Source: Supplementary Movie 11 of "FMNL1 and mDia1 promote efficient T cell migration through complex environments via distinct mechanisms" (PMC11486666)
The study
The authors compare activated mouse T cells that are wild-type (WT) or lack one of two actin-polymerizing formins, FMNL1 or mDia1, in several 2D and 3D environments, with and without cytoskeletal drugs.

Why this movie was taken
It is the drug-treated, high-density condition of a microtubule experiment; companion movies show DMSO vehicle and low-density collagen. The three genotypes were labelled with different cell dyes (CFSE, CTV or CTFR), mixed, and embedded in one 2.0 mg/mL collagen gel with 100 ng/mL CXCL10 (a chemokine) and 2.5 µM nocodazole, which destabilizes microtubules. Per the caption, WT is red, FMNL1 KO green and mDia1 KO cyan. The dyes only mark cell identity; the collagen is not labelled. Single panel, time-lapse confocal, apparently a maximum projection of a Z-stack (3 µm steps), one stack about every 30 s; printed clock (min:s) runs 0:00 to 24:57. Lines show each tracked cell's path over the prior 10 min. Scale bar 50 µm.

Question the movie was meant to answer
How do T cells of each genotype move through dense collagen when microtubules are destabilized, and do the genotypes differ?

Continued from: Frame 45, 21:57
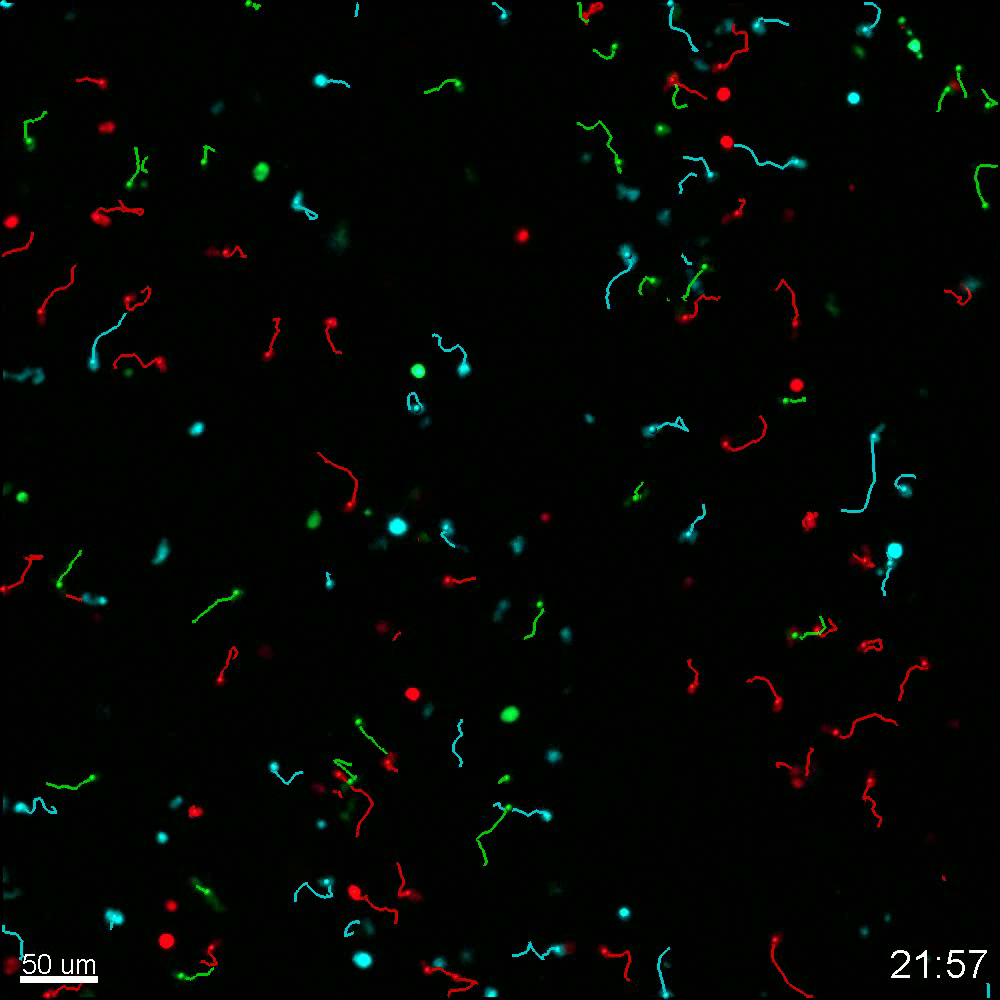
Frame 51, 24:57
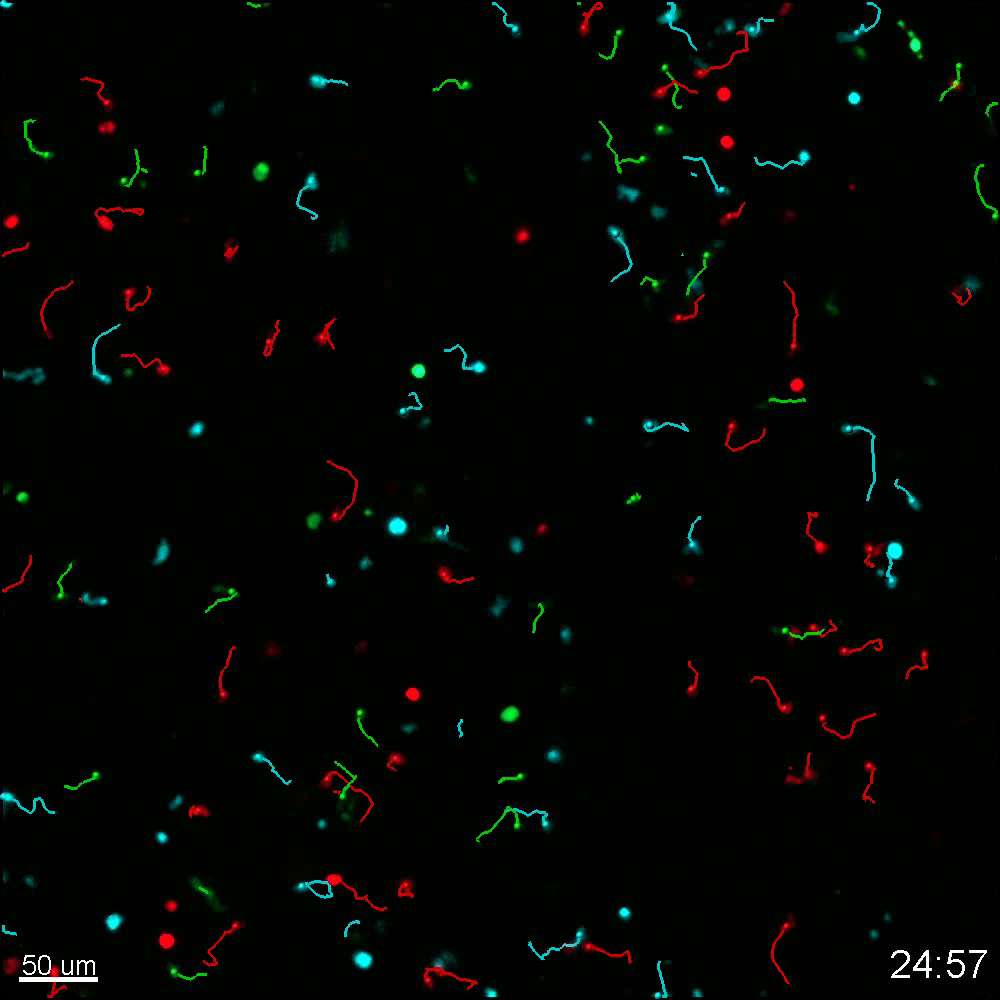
Stalled cells keep finding new fronts to the end. The long mDia1 KO runner almost stops for about a minute and a half, then turns nearly at right angles and covers about 17 µm, mostly in the last minute. The pause before the new heading suggests it lost or withdrew one front before building another, perhaps at a blocked pore. A WT cell knotted in place escapes by about 18 µm, another WT cell backtracks, and the WT cell with the dim lobe is now compact, so if the lobe was its own, that protrusion probably failed.

Clear WT and mDia1 KO movers gain about 6-20 µm. Many FMNL1 KO cells gain 3-14 µm and several stall, yet one turns sharply and covers about 16 µm.

Overall, all three genotypes still crawl under nocodazole. Over the whole movie FMNL1 KO cells are modestly slower than WT (median about 3.0 against 3.6 µm/min) and about half as likely to make a 20 µm run within five minutes, while mDia1 KO cells (3.8 µm/min) show no deficit. In the vehicle companion, cells in the same collagen density turn at least as often and cover less ground, so the turning here is not a sign of microtubule loss; crawling in dense collagen already includes it.

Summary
Activated T cells keep crawling through dense collagen under nocodazole, probably by cycles of actin-driven protrusion and myosin-driven rear retraction. At 0:00, round, elongated and lobed cells of all three genotypes share the gel. By 3:29, clear movers of each genotype advance about 4-7 µm/min, with no common heading, as expected if the CXCL10 is uniform. From 6:59 to 10:28 movement is intermittent: cells run, turn and stall. By 13:28 an mDia1 KO runner hooks back, a WT cell rounds up, and a WT body held for ten minutes at the end of a thin strand moves about 20 µm along it into the lobe ahead. By 15:58 the rounded WT cell has elongated and left sideways, so its rounding was reversible. At 18:27 another WT cell retraces its path. Between 21:57 and 24:57 an mDia1 KO runner pauses for about 1.5 min, turns nearly at right angles and moves on. Many smooth round cells never move. Blocked pores or lost polarity could explain the stalls, but collagen, nuclei and actin are unlabelled.

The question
Largely answered for this gel. All three genotypes migrate in dense collagen with nocodazole, so neither formin is indispensable. Over the 55-66 cells per genotype tracked for at least 5 min, median speeds are 3.6 (WT), 3.0 (FMNL1 KO) and 3.8 µm/min (mDia1 KO), and average 5-min displacements are 11.0, 7.7 and 12.4 µm. FMNL1 KO cells make a 20 µm run within 5 min about half as often as WT (20% against 41%; mDia1 KO 48%). The FMNL1 deficit is modest but present in every interval; mDia1 KO shows none. In the dense vehicle companion, cells are slower (2.0, 2.5 and 2.5 µm/min) and turn more, and FMNL1 KO is not slower than WT, so nocodazole does not stop migration here and probably promotes it. In the low-density nocodazole companion all genotypes are faster (5.7, 5.8 and 7.3 µm/min), as expected if pore size limits speed, and FMNL1 KO matches WT in speed there. These are projected tracks from one movie per condition, so replicates are needed.

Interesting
1. Smooth round cells of every genotype stay fixed from 0:00 to 24:57. Similar numbers (roughly 15) stay fixed in the vehicle companion, so the drug is not needed to produce them; nocodazole-induced mitotic arrest or hypercontraction is unlikely to be the main cause. They may be dead or resting. A viability dye with phospho-histone H3 staining would separate these.

2. Some cells stall, then leave sideways or backward (WT at 15:58 and 18:27; mDia1 KO at 24:57), and one WT body passes along a thin strand only after a long hold (0:00 to 13:28). They may switch fronts, or eventually squeeze through, when the nucleus meets a tight pore. The sequence is clear in a few cells; the mechanism is a guess. Imaging nuclei, F-actin and collagen together, with and without nocodazole, would test it.

3. Compared with vehicle, nocodazole tracks are faster in WT (3.6 against 2.0 µm/min) and mDia1 KO (3.8 against 2.5), but less so in FMNL1 KO (3.0 against 2.5). In T cells nocodazole activates RhoA (PMC2808253), and FMNL1 builds actin behind the nucleus to push it through gaps (PMC7308091). My guess is that extra RhoA-driven contraction speeds passage, does not need mDia1 for this, and pays off less without FMNL1. Bright WT cells are harder to track in the vehicle movie and gels may differ, so confidence is moderate. Replicate gels, a ROCK inhibitor with nocodazole and nuclear-passage timing would test it.

